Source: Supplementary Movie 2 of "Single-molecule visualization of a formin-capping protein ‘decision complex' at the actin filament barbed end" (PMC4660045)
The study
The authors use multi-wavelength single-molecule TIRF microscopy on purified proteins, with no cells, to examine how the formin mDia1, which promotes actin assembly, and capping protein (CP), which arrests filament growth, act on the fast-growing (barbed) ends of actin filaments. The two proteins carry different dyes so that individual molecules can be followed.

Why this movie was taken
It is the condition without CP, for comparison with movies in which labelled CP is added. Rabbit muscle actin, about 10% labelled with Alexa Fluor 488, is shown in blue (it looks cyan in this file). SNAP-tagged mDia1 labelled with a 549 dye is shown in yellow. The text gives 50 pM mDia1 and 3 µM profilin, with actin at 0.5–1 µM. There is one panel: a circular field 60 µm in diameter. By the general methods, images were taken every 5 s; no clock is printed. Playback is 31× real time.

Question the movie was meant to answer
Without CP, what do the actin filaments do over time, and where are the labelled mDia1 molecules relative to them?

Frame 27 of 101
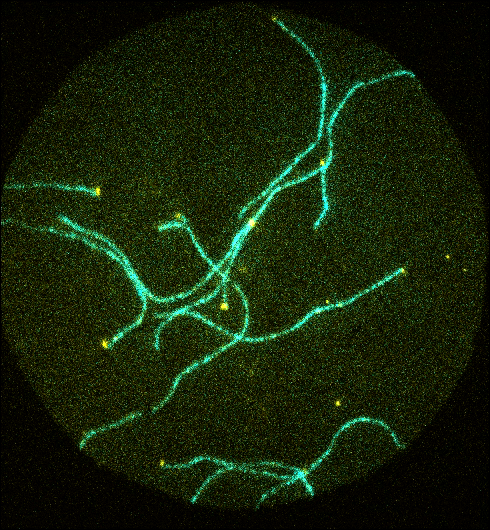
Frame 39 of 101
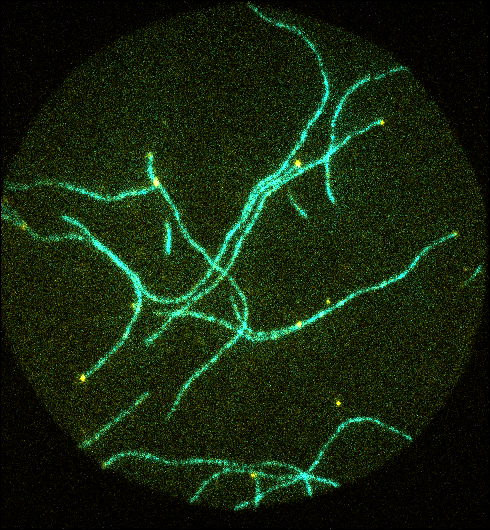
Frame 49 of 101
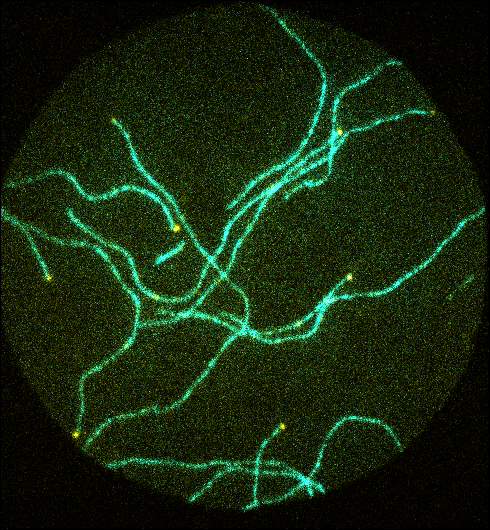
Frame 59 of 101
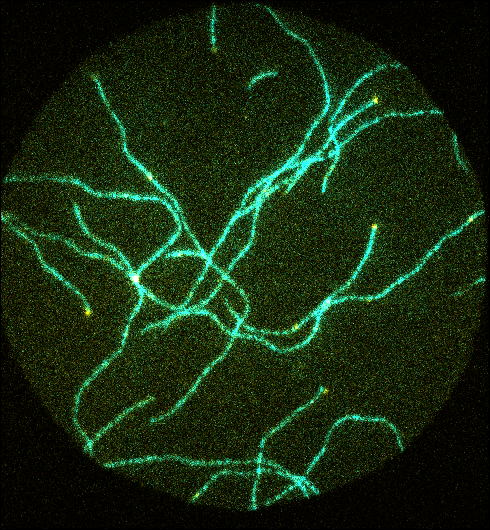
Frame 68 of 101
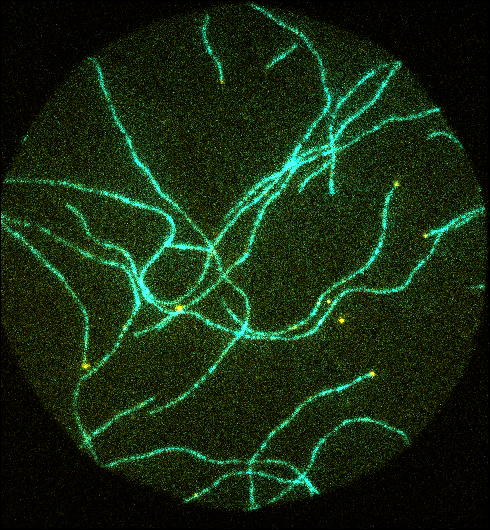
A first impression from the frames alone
A formin-bound tip is held at a crossing, buckles its own shaft, then turns sharply down the neighbour instead of crossing. Seen: between about frames 39 and 43 the bright mDia1 tip hardly advances at the contact, where about 2.5 µm of growth would be expected in 20 s. The neighbour is kinked at the contact around frames 39-41. By frames 46-49 the tip has slid down along the neighbour and turned away, and the shaft behind it, nearly straight before, is wavy. This precedes the loop described in the notes at about frame 55 and was not reported there. Inference: subunits kept adding while the tip was pinned, so the extra length went into buckling the shaft, and mDia1 tolerated compression and a large change of direction without release. Drift or bending of both filaments could mimic part of this.

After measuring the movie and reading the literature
Blocked actin tip keeps growing, pushing filament backwards
In one measured case, a growing actin filament with the protein mDia1 on its tip met another filament and its tip stopped advancing for about 15 seconds, yet the filament kept lengthening at its usual speed, and its older part moved backward and bent before the tip turned along the neighbour.

Without capping protein, mDia1 is expected to ride a steadily growing barbed end. The question was what happens when such an end meets another filament. The account below rests on one measured event; force, anchoring and cause could not be tested.

The filament entering from the left touches the neighbour at frame 39. Tip and neighbour move on together until frame 41; the tip is then held for about 15 s (frames 41-44), jumps down along the neighbour at frame 45, and leaves it on the original side by frames 47-49. The hold starts about two frames later than first stated.

A speckle built into the shaft just behind the tip serves as a fixed mark. Its contour distance from the tip increases almost linearly: 0.697±0.011 µm/frame across the hold, 0.668±0.026 before, 0.748±0.019 late in the record, about 0.14 µm/s, within the paper's range. Assembly did not slow. The contour measured from the field edge grew less, 0.529±0.047, because up to 0.6 µm slid out of view or was lost in tracing.

The new length went backward. The speckle, stationary until frame 42, moved about 1.7 µm toward the filament's origin by frame 45, and slack between field edge and speckle rose by 1.05 µm in four frames, peaking just after the hold. In two shafts with free tips the largest four-frame rises were 0.25 and 0.50 µm, though over shorter segments. Stationary spots exclude drift. mDia1 stayed at the tip.

The best account is growth-driven bending of a loosely held filament. The bends are long, so the force is tiny, roughly hundredths of a piconewton (estimate); unchanged growth is expected, and load-dependence is not tested. The tip may have been blocked or stuck to the neighbour: mDia1 can sit on filament sides, and the buffer contains dextran. The turn is weaker evidence, because another tip curved strongly with nothing in its way.

The behaviour is not obligatory. A second tip was held at frames 10-13 while its shaft arched, then crossed; others crossed without an obvious hold. In other movies the full event was shown in 0 of 2 viewed; Movie 6 repeats only the turn.

The paper does not discuss collisions or bending. Buckling of filaments growing from immobilised formins is long known (Kovar and Pollard 2004, recalled, cited), and loaded filaments can grow at the free rate. What is left as new is the setting.

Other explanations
1. Growth paused during contact: rejected by the speckle, 0.697±0.011 µm/frame in the hold against 0.668±0.026 before. About 3%.
2. Stage drift: rejected by immobile spots. About 1%.
3. Whole filament sliding back without bending: part only. Of about 1.7 µm rearward movement, up to 0.6 µm may be sliding and about 1 µm is new slack. Alone, about 5%.
4. Thermal bending fixed by the surface, with the tip held by chance: two free-tip shafts showed 4-frame slack rises of at most 0.25 and 0.50 µm against 1.05-1.57 µm here, but there are only two and their segments are shorter. About 15%.
5. The hold is adhesion (mDia1 gripping the neighbour's side, or dextran-driven zippering) rather than steric blocking. mDia1 can sit on filament sides; the movie cannot separate these. About 40% within the main explanation.
6. The speckle is mDia1 moving along the shaft, not a fixed mark: its distance from the tip is linear, without the random walk of the paper's sliding molecules (0.029 µm²/s). About 3%.
7. Turning is the tip's own wandering: free tips do turn. About 40% for the change of direction; it does not explain the hold.

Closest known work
Nearest that I opened: PMC3082516 (passages): loaded filaments without formin grow at the same rate as when free. Same: no slowdown under small load. Different: short anchored filaments between magnetic beads; buckling ruled out there.
Nearest overall, not opened: Kovar & Pollard 2004 (PNAS), not found in the searches, known from memory and seen only as a citation in PMC5614989 and PMC3082516: filaments growing from immobilised formins buckle, giving piconewton forces. Left as new: only the setting, a free mDia1 end held at one neighbouring filament, n=1.
PMC5614989 (opened at passages): Cdc12; mentions compressive force from formin pushing on the filament; studies myosin pulling.
PMC5969902 (opened, no matching passage for buckling, compression or pushing): by abstract, tension speeds formin dissociation.
PMC4506460 (opened at passages): review; pulling forces on formins.
PMC5698482 (abstract only): tension and torque change mDia1 growth rate.
PMC2443286 (listing only): methylcellulose bundles actin, relevant to zippering.

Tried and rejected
The first contour trace jumped to other filaments in frames 41, 42 and 46-48 and was repeated with a mask. Edge-to-tip contour as the growth measure gave 0.529±0.047 µm/frame in the hold and 0.619±0.015 in frames 22-36; it was set aside because shaft can slide past the edge, and the speckle was used instead. The neighbour's position by brightest pixel per row was contaminated. A second event (frames 8-14) was too noisy for a rate test. In the control, the right filament's frame 80 was a wrong trace and excluded. Growth pause, drift and pure sliding were rejected. Whole-shaft slack as proof of obstruction was dropped, since a free tip reached 2.4-2.8 µm.

